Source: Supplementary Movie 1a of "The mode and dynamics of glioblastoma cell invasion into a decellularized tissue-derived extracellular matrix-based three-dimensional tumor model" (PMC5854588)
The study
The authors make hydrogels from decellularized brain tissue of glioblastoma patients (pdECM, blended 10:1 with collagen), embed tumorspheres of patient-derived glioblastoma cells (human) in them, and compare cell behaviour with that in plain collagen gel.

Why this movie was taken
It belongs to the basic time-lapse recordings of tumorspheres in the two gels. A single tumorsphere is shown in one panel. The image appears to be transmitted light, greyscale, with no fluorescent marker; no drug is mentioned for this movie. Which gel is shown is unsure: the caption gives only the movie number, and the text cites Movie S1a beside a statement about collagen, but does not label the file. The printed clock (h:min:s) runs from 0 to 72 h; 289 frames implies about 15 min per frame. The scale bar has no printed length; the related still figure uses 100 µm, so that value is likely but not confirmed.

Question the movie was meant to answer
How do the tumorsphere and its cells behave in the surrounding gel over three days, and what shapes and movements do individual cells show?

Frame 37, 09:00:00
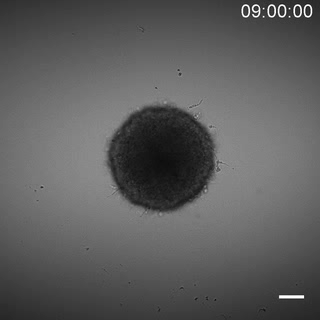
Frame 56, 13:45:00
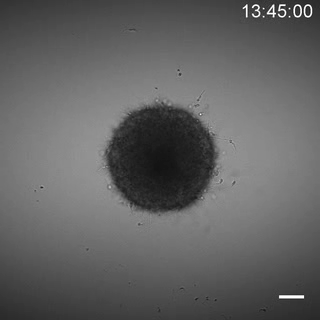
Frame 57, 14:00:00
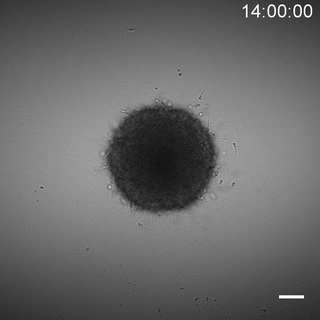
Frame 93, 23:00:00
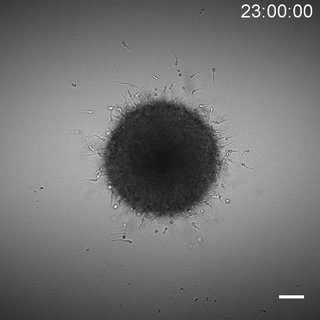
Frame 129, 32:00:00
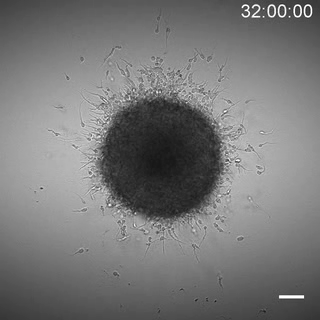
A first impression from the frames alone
Sphere widening starts with invasion and stays nearly isotropic although cell loss is not. Seen: the dark mass hardly exceeds its starting width until about 8 to 9 h. It then widens steadily by roughly 45 to 50% in total, starting about when processes first grip the gel. Its centre stays put and all sides move out similarly, although far more cells leave above from 26 to 51 h. Inference: if the mass stayed spherical, a 1.5-fold width would mean about 3.4-fold volume, or about 1.75 doublings in 72 h on top of every exported cell. Rim traction that spreads and flattens the mass, like an aggregate wetting its substrate, explains the shared onset without needing that much growth. Loosening and halo cells overlying the rim could also add width.

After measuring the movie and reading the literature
Tumour ball widens evenly while its centre lightens
In this movie one ball of glioblastoma cells widens evenly on all sides by about two thirds over three days, without waiting for the main escape of cells and while its centre lets more light through, so its width alone probably overstates its growth; the cause is untested.

What drives the widening cannot be settled from these files: height, cell number, proliferation arrest and traction inhibition are all missing. What can be checked is the outline, its timing and how much light passes through.

A tumour ball shedding cells into a gel may widen because its cells divide, because it loosens, or because rim cells pull it flat. The first reader favoured pulling, mainly because widening seemed to start at 8 to 9 h. The widening is real; that onset is not. At half-contrast the outline dips slightly in the first hour, then rises continuously from 97 px at 2 h to 160 px at 72 h, about 65%, with no break at 8 to 9 h. I cannot claim that widening comes before the first processes: the diameter passes its starting value at about 4 h, and a process is visible at 3 to 3.5 h. It does not wait for bulk escape, which raises rim texture only near 14 h.

The four sides advance 30 to 33 px. At 32 h the upper halo is about twice any other, yet the upper edge gains no more than the rest. This evenness holds in 1 of 2 spheres; the pdECM sphere in Movie 1d becomes lobed, widens fast alongside early escape and nearly stops after 14 h.

In 2 of 2 spheres the centre becomes more transparent as width rises. In 1a apparent central optical density falls from about 2.0 to 1.1 and the profile flattens at 40 to 50 h. A solid ball growing at constant density should darken. Diameter cubed gives 4.6-fold, summed apparent density only 1.9 to 2.4-fold. Scattered light is a poor thickness gauge, and density rose briefly at 2 to 4 h, so width probably, not certainly, overstates growth. Flattening, loosening and hollowing are not separable. The 500 µm wells could limit height after about 38 h in 1a, but 1d flattens without reaching that size. Debris shows no inward pull, and at most a slight outward shift, but may rest on glass.

The source paper says the pdECM core "had spread widely"; Fig 3A shows widening in both gels and a central hole in collagen, with no plot of core size in Figs 3, 4, 7 or Supplementary Fig 2. The nearest paper opened, PMC4791242, reports linear expansion and a looser mass in fibrosarcoma spheroids. What is left as new is a per-side time course for one sphere: a modest case of a known kind, and a caution against reading width as volume.

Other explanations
1. PURE PROLIFERATION at constant density and shape (about 12%). For: smooth, even widening with no break at invasion. Against: needs 4.6-fold volume plus exported cells, and central OD falls. Not excluded: the optical test is indirect and no proliferation data for the core exist.

2. RIM TRACTION FLATTENING THE MASS, the first reader's cause (about 18% as main cause). For: flatter profile in 2 of 2; in 1d widening is fastest during early escape; in 1a the rate does rise after 14 h as escape grows, and first processes at 3-3.5 h roughly coincide with net widening. Against: no break at 8-9 h; the side with most escape does not widen faster; the early profile persists until about 37 h although width has already risen from 97 to 124 px; no inward pull on debris. Debris caveat: fitted radial displacement at r = 100 px is 0.06 px at 10 h, 0.11 [0.05, 0.34] at 25 h, 0.02 [-0.10, 0.44] at 30 h and 0.47 [0.02, 0.71] at 45 h, so near zero to slightly outward, less than the 2.0-2.7 px push an incompressible gel would give at 25-30 h. Debris may lie on the glass, and then tests neither pull nor push.

3. HALO CELLS COUNTED AS CORE (about 8% as main cause). It probably blurs the late edge: strict and loose thresholds are about 8-13 px apart before 24 h and 15.5 px apart at 72 h. It cannot explain widening before 14 h.

4. FOCUS, ZOOM OR DRIFT ARTEFACT (under 5%). Debris shows about 1 px drift and no comparable radial expansion. Focus or warming may contribute to the first-hour dip.

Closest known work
Nearest: PMC4791242 (opened by keyword passages). Fibrosarcoma spheroids in collagen expand linearly, attributed mostly to peripheral migration, and form a less compact mass once cells invade. Same: linear expansion and a looser mass. Differs: cell type, 7 days, periphery including invading cells rather than the core.

PMC5854588 (source, opened): same experiment; core spreading stated in words, no time course.

PMC11069407 (opened by passages): glioblastoma spheroids in collagen change size before migration; untreated ones contract, drug-treated ones swell, and far gel moves inward in both. Differs: expansion needs the drug.

PMC2270258 (opened by passages): MRI of a U87mEGFR spheroid in collagen; volume rises through 12 h while few cells invade. Differs: anisotropic, room temperature, short.

PMC11665421 (opened by passages): delayed then steady radius growth over 24-72 h; authors did not separate migration from proliferation. Differs: other cell lines, invasive strands included.

PMC12442610 (listing only): active wetting of breast cancer spheroids; general support for wetting.

Left as new: only the per-side time course for one glioblastoma core, with evenness despite lopsided escape and central lightening.

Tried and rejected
Shared onset at 8-9 h: rejected. My own stronger claim that widening precedes the first processes: withdrawn, since net widening begins at about 4 h and a process is visible at 3-3.5 h, and 1d shows near-simultaneous starts. Gel depth as general cause of flattening: not supported by 1d. Interior optical flow: noisy, exceeded edge speed, discarded. Debris as gel marker: near zero, may be on glass, matches fail once covered. Early OD profile as proof of a sphere (0.86/0.71): rejected because it shifts with black-level offset. Halo gain over 26-51 h as an asymmetry measure: saturates, so time-resolved values used.

